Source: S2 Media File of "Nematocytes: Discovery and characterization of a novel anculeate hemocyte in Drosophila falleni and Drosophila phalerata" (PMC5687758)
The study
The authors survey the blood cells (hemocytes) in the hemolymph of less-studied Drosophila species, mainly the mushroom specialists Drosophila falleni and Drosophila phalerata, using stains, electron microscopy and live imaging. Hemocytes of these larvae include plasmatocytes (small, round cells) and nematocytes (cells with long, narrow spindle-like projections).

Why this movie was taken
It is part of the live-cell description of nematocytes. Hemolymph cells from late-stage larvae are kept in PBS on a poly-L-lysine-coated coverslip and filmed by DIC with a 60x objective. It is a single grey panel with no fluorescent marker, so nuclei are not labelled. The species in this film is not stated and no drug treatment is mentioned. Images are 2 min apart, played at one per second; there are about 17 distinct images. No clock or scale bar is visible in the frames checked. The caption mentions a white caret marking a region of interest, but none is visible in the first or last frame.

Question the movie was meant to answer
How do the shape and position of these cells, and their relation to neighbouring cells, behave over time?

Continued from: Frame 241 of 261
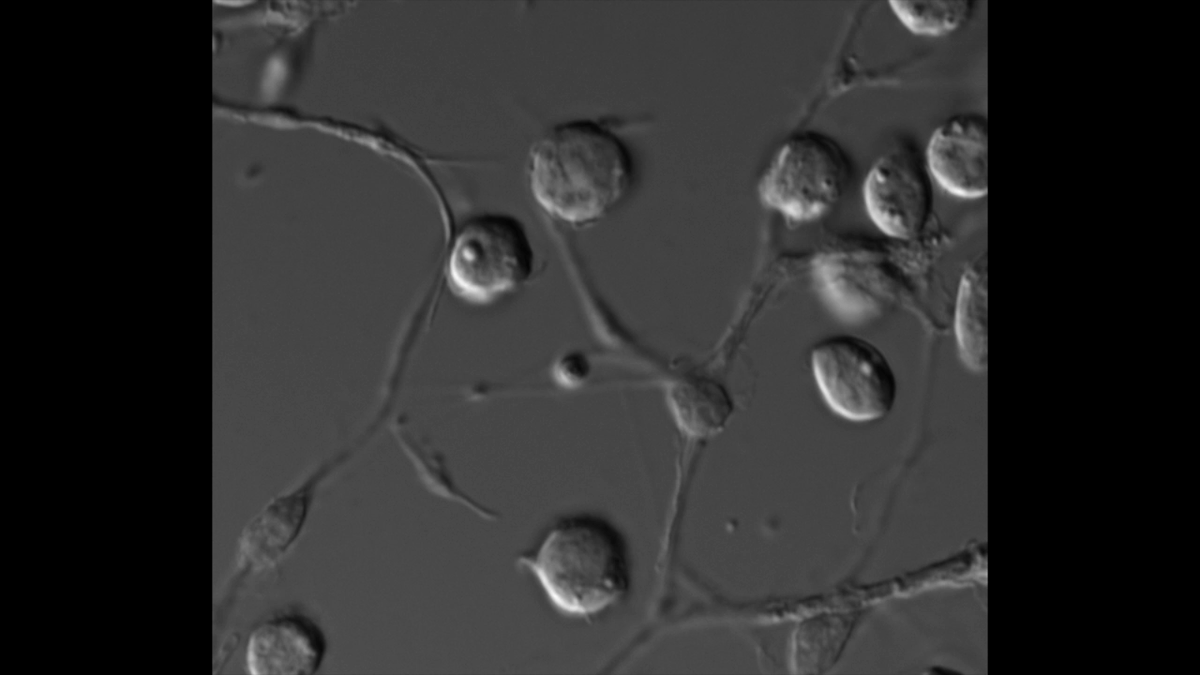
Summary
These hemocytes show two behaviours in the same dish. Plasmatocyte-like cells stay anchored and change shape modestly, while nematocytes repeatedly extend, bend, attach and shorten, probably through actin, microtubules and actomyosin. The film holds nine recorded images; at the stated 2 min each they span 16 min.

At the start, two clear spindle cells lay beside rounded or oval neighbours. By 4 min (frame 59) both had lengthened greatly, and an angular, apparently crawling cell had become spindle-like. By 6 min (frame 88) arms had retracted and the two central bodies had drawn together. At 8 to 10 min (frames 117–146) strands formed a web whose straight segments and Y-junctions suggest tension, while the central body blurred, probably lifting off the glass. By 12 min it was back in focus and probing. At 14–16 min (frames 204–233) strands shifted sideways, parallel arms gave way to thicker cables, and the central cell sat as a hub of several arms. The rest of the film repeats that last image.

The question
The movie answers this partly. Nematocyte shape is clearly dynamic: frames 1, 59, 146, 204 and 233 show spindles lengthening, branching, curving and shortening between recorded images. Their bodies move: the central one shifts about its own length between frames 175 and 204, whereas the plasmatocyte-like cells followed move about a fifth of a diameter or less in the whole film. Contacts with neighbours are made and exchanged: strands curve around or touch plasmatocyte-like cells (frames 59, 146, 204).

What the contacts mean is unclear. Without membrane or nuclear labels, adhesion, overlap and fusion look alike, and cell identities cannot be followed securely through two-minute gaps. I saw no engulfment or lasting capture. This field was in PBS on poly-L-lysine, so behaviour inside the larva remains untested; web-like hemocyte structures have been reported in D. falleni, D. phalerata and other drosophilids after wasp infection [PMC11011451].

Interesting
1. Nematocyte strands appear to gather into cables: two arms beside the smooth oval nematocyte give way to one thick, rough cable (frames 204–233), and a thick, rough strand also appears late in another film of the series. This could be zippering, fusion or one arm replacing another. The change is clear, its mechanism uncertain. Mixing differently labelled cells and testing for cytoplasmic exchange would separate these.

2. Plasmatocyte-like cells reshape, mostly toward round. The large lower cell goes from about 1.5 times as long as wide to nearly circular, with most of the change in the first 2 min and the rest by 10–12 min, and the teardrop loses its point late. A tapered cell instead draws out a sharp tip by 6–8 min and then shortens. Cells also round in another film of the series. I am sure of the rounding, but not that it depends on nematocytes. It could reflect cortical tension, loss of microtubule support, or PBS stress. Hemolymph-like medium, osmolarity controls and tubulin or actin labels would test this.

3. Small spindles and swellings appear away from obvious cell bodies, including a small spindle beside a former junction (frame 233). They could be motile nucleus-free fragments, detached arms or new arrivals. Anucleate fragments released from giant hemocytes and nematocytes are known in Zaprionus indianus [PMC10768004], so fragments are plausible, but this film shows no release. Faster imaging with live DNA and membrane dyes would show origin and whether a nucleus is present.

